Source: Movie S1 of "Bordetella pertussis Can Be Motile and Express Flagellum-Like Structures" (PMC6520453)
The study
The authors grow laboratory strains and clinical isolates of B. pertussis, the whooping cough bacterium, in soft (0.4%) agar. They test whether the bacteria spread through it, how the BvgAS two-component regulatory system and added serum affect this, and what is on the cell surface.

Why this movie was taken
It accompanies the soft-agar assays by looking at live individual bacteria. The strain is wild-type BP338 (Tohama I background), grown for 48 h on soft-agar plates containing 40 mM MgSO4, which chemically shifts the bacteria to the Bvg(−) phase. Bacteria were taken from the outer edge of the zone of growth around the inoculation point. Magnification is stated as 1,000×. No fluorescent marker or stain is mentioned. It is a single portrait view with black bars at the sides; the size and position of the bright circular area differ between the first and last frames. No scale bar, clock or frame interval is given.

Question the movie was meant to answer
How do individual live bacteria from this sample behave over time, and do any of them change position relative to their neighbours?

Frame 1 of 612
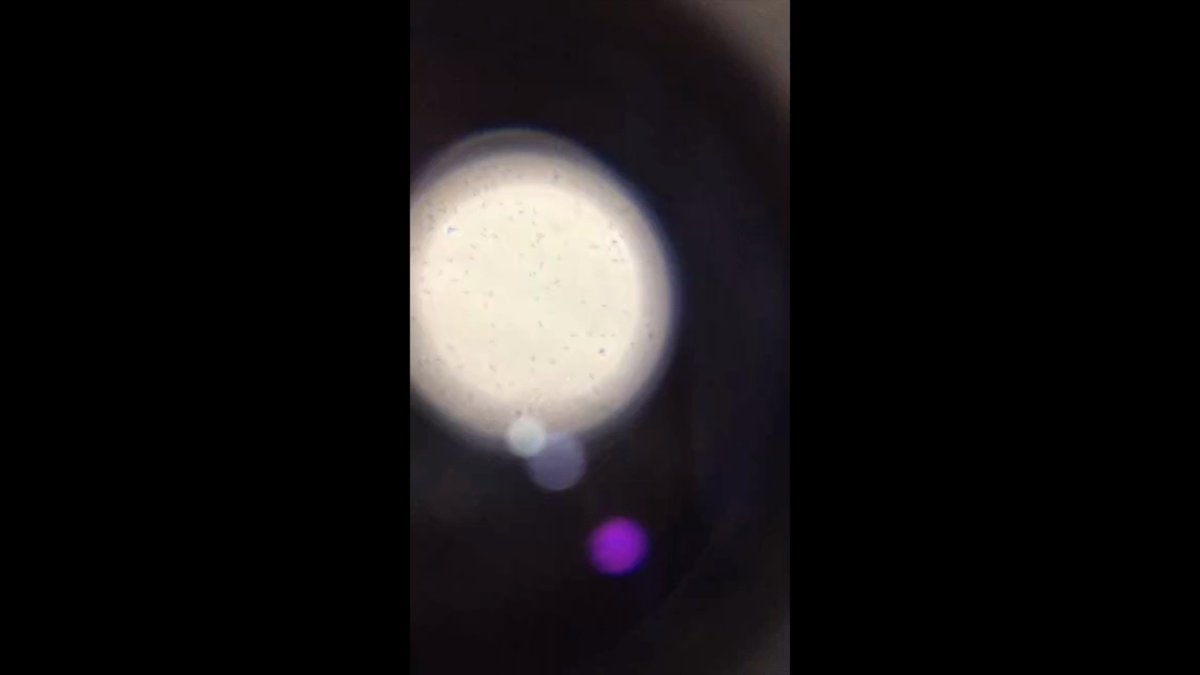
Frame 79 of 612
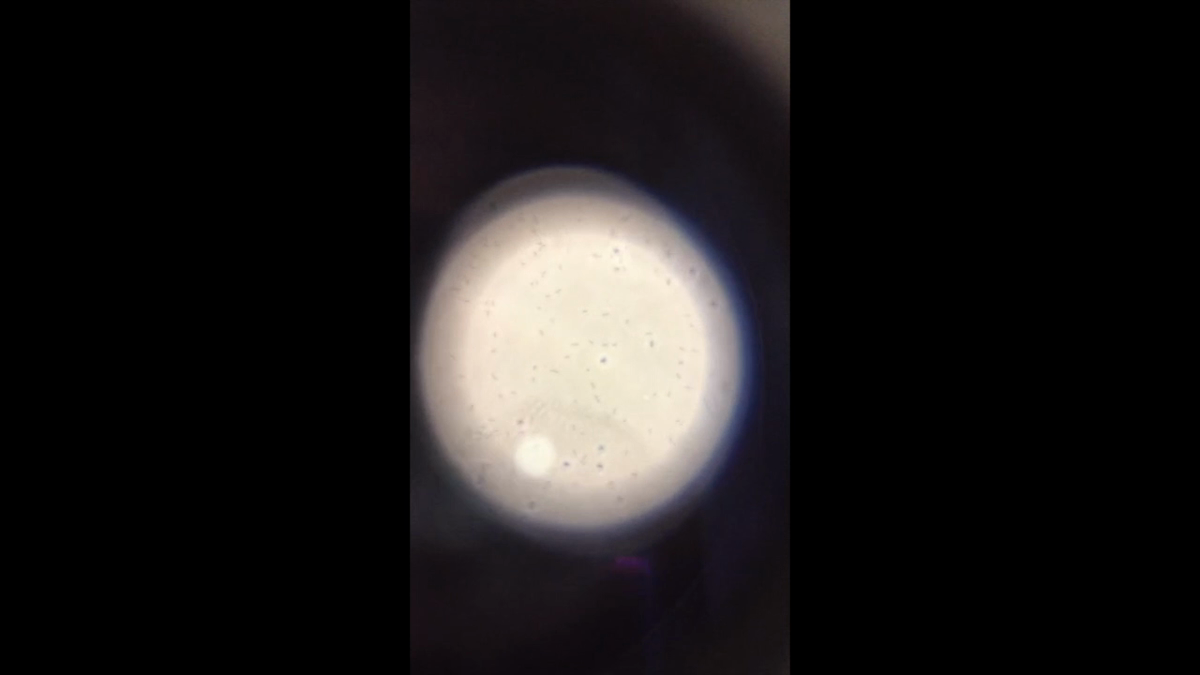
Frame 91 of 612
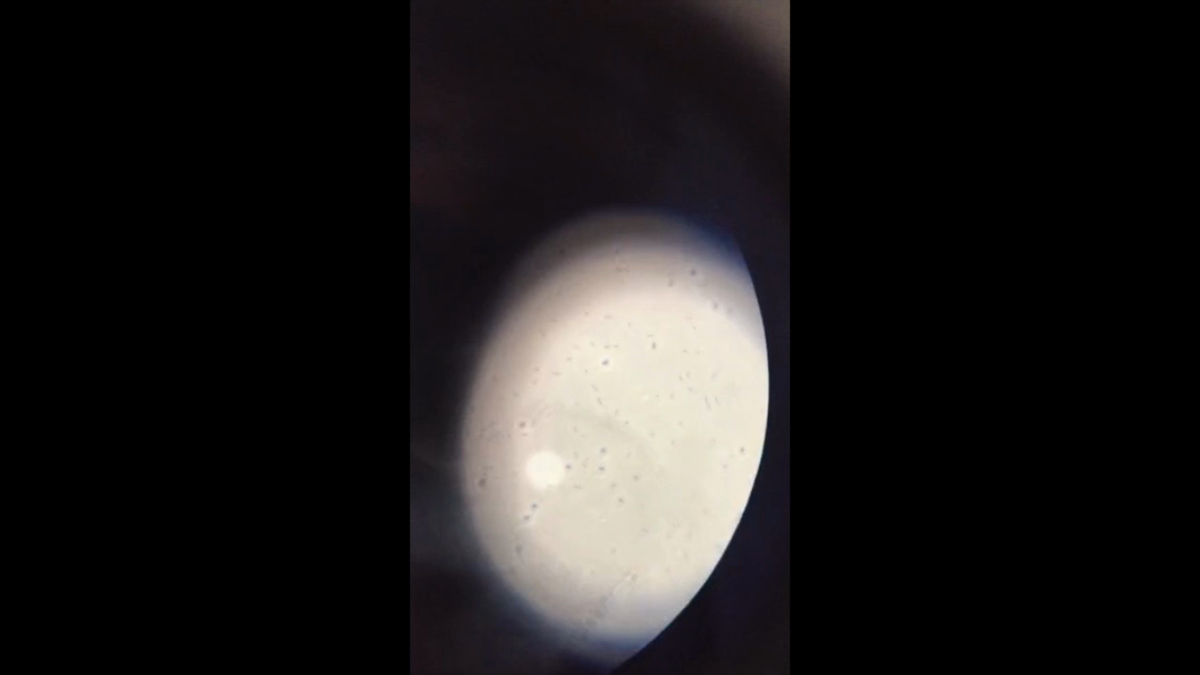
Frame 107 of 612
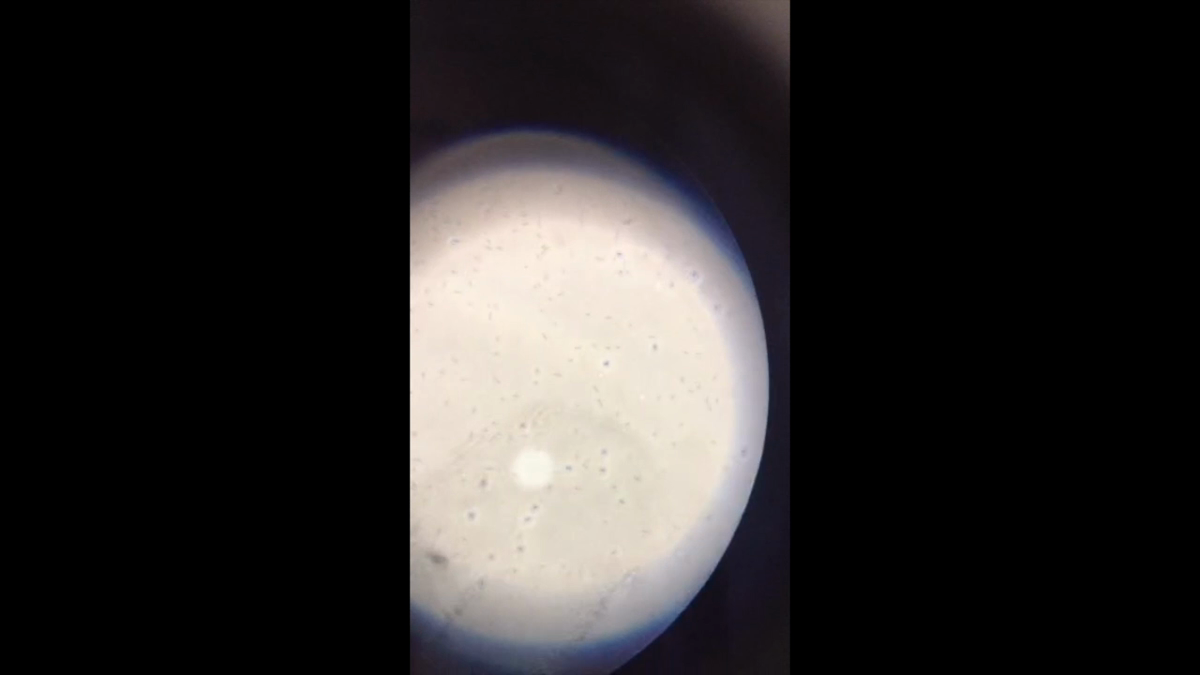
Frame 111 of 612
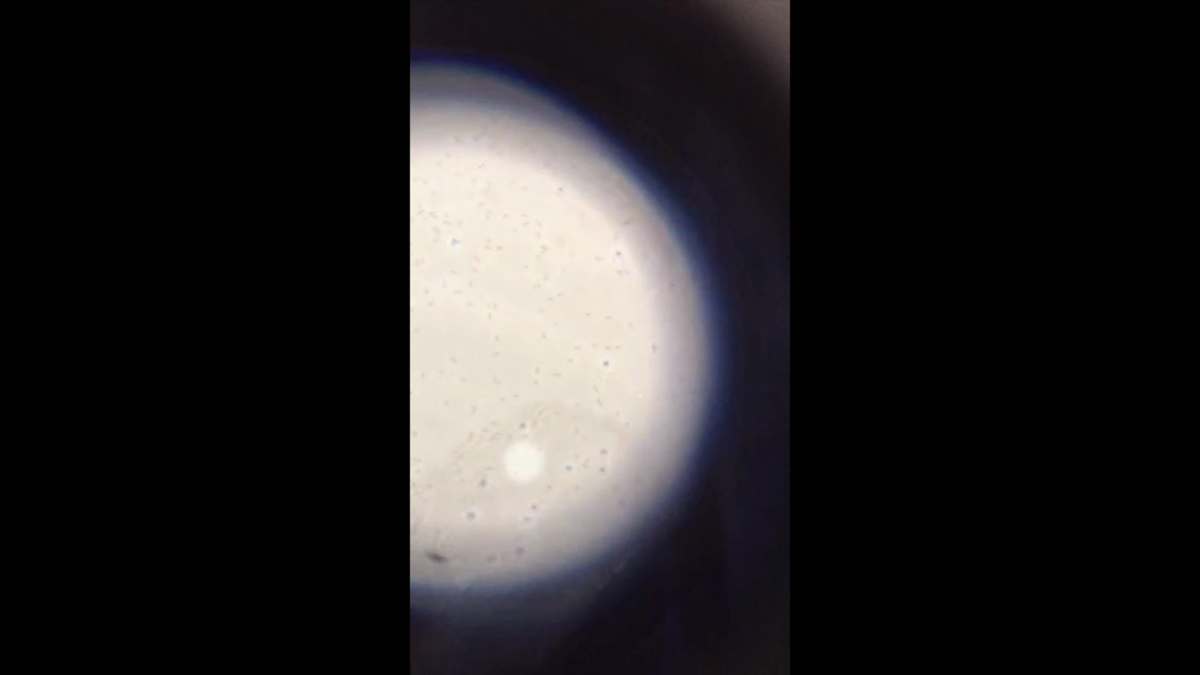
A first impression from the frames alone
A minority of Bvg(-) B. pertussis cells propel themselves past stationary neighbours. Seen, by the tracking in the notes: separate cells travel about 12 body lengths (frames 1-109), 12 (217-251) and 18 (483-577), with distance growing almost in proportion to time, while nearby rods keep their spacing. Headings differ at the same moment, which argues against a shared current; persistence argues against diffusion. The contact sheets confirm the stable rod pattern but are too sparse to link swimmers alone. Known: the species is classically called non-motile, although it carries flagellar genes. Inference: some cells have a working motor, most simply flagella repressed in the Bvg(+) phase. Neither the filament nor the dependence on Bvg phase is shown.

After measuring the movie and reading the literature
Some whooping cough bacteria visibly swim past neighbours
In one film without controls, about 15 tracked bacteria move steadily in differing directions past neighbours that stay put, which is what the source paper says this movie shows.

Bordetella pertussis is classically called non-motile although it keeps flagellar genes. The first reader claimed that a minority of cells in this movie propel themselves past stationary neighbours. The decisive controls for the cause (killed cells or beads, a flagellin mutant, a Bvg(+) film, an identity check) do not exist here. The motion itself can be tested, and it is there.

The film is hand-held, so I aligned frames on the cells (residual 0.7-1.0 px). The fixed rods form a stable map: 54 of 57 central objects in the first 111 frames remain near the end, with 0.2 px scatter. Against it, single dark bodies draw long paths. At a strict threshold 15 of 140 tracks exceed eight body lengths and are straight; none of six frame-scrambled runs gives one. A looser threshold gives 18, of which up to two may be false and two are probably one cell. The reader's three runs are all recovered, at 12, 13.5 and 20 body lengths, nearly linear in frame number.

Diffusion does not fit: 34 of 35 larger tracks, not selected for straightness, keep their direction. Not every moving object swims: some tracks wander, and over all 238 measurable tracks persistence is weak. A single current does not fit: 29 concurrent pairs have mean cosine about zero. Local flow is harder to dismiss. Seven of eleven nearby pairs head less than 90 degrees apart, the closest by only 22; yet another close pair differs by 140 degrees, and six of eleven path crossings at differing times are at 115-151 degrees.

Active swimming is the best reading (inference). About 2.6% of visible objects move at a time, so 'minority' is fair, though fixed rods may be stuck to glass. That flagella drive it, or that it needs the Bvg(-) phase, is untested in the film. The paper offers soft-agar zones that grow with MgSO4 and in a Bvg(-) mutant, a thin filament on about 23% of cells, and flagellin only in motile strains, while stating that flagellum dependence was not shown. It denies contamination but shows no test of the filmed sample.

None of this is new. The movie legend already reports rapid movement of several individual bacteria and the text calls it swimming. All figures and supplements were opened. Four searches and two other opened papers gave no other account of swimming B. pertussis cells. What remains is measurement only: observation confirmed, mechanism untested, already in the source.

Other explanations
(1) Camera or stage motion: residual <=1 px, 54 of 57 objects in place; <1%. (2) Tracker linking error: strict threshold 15 real against 0 of six scrambled runs; loose threshold leaves 0-2 false tracks of 18; <1% for the finding as a whole, real for single faint tracks such as 322. (3) Brownian motion: turning cosine positive in 34 of 35 larger tracks, random walks pass in 236 of 360,000; 1% for the swimmers, but likely for some other tracks, e.g. 249 with exponent 1.2. (4) Flow: one common current is excluded by headings up to 179 degrees apart. Local flow is less cleanly excluded: 7 of 11 concurrent pairs within 20 body lengths are <90 degrees apart, the closest (1.7 body lengths) only 22; but another pair at 2.5 body lengths is 140 degrees apart, and 6 of 11 path crossings at differing times are at 115-151 degrees. Depth-dependent shear needs beads or killed cells; about 4%. (5) Motile contaminant: not testable from pixels; authors report confirmation in independent labs and deny it; about 10%.

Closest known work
Nearest, PMC6520453 (opened, read): the source; same movie, strain and conclusion; what is left is only track-level numbers. PMC12805831 (opened at motility/flagella passages): review placing flagella-related genes among Bvg(-)-phase genes, motility data mainly B. bronchiseptica; no swimming cells in the passages seen. PMC11019879 (opened at the same words): RisA control of B. pertussis flagellar and chemotaxis genes, transcription only. PMC10955343 (not opened, opening seen): B. bronchiseptica motility regulators.

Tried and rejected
My first control scrambled the strict detections while the 18 tracks came from the loose set. Rerun on both: strict again 0 above 8 body lengths, with one scrambled track above 6; loose gives 0-1, and displaced detections give 2 above 8. I therefore lowered the headline from 18 to 15 of 140. A check's displaced control stopped on an empty list; rerun in a check. Per-track p values and the heading p value are not relied on, since tracks are selected and not all independent. Camera drift, noise linking, diffusion and a common current were rejected; local shear was weakened, not excluded. Absolute speed was not computed.

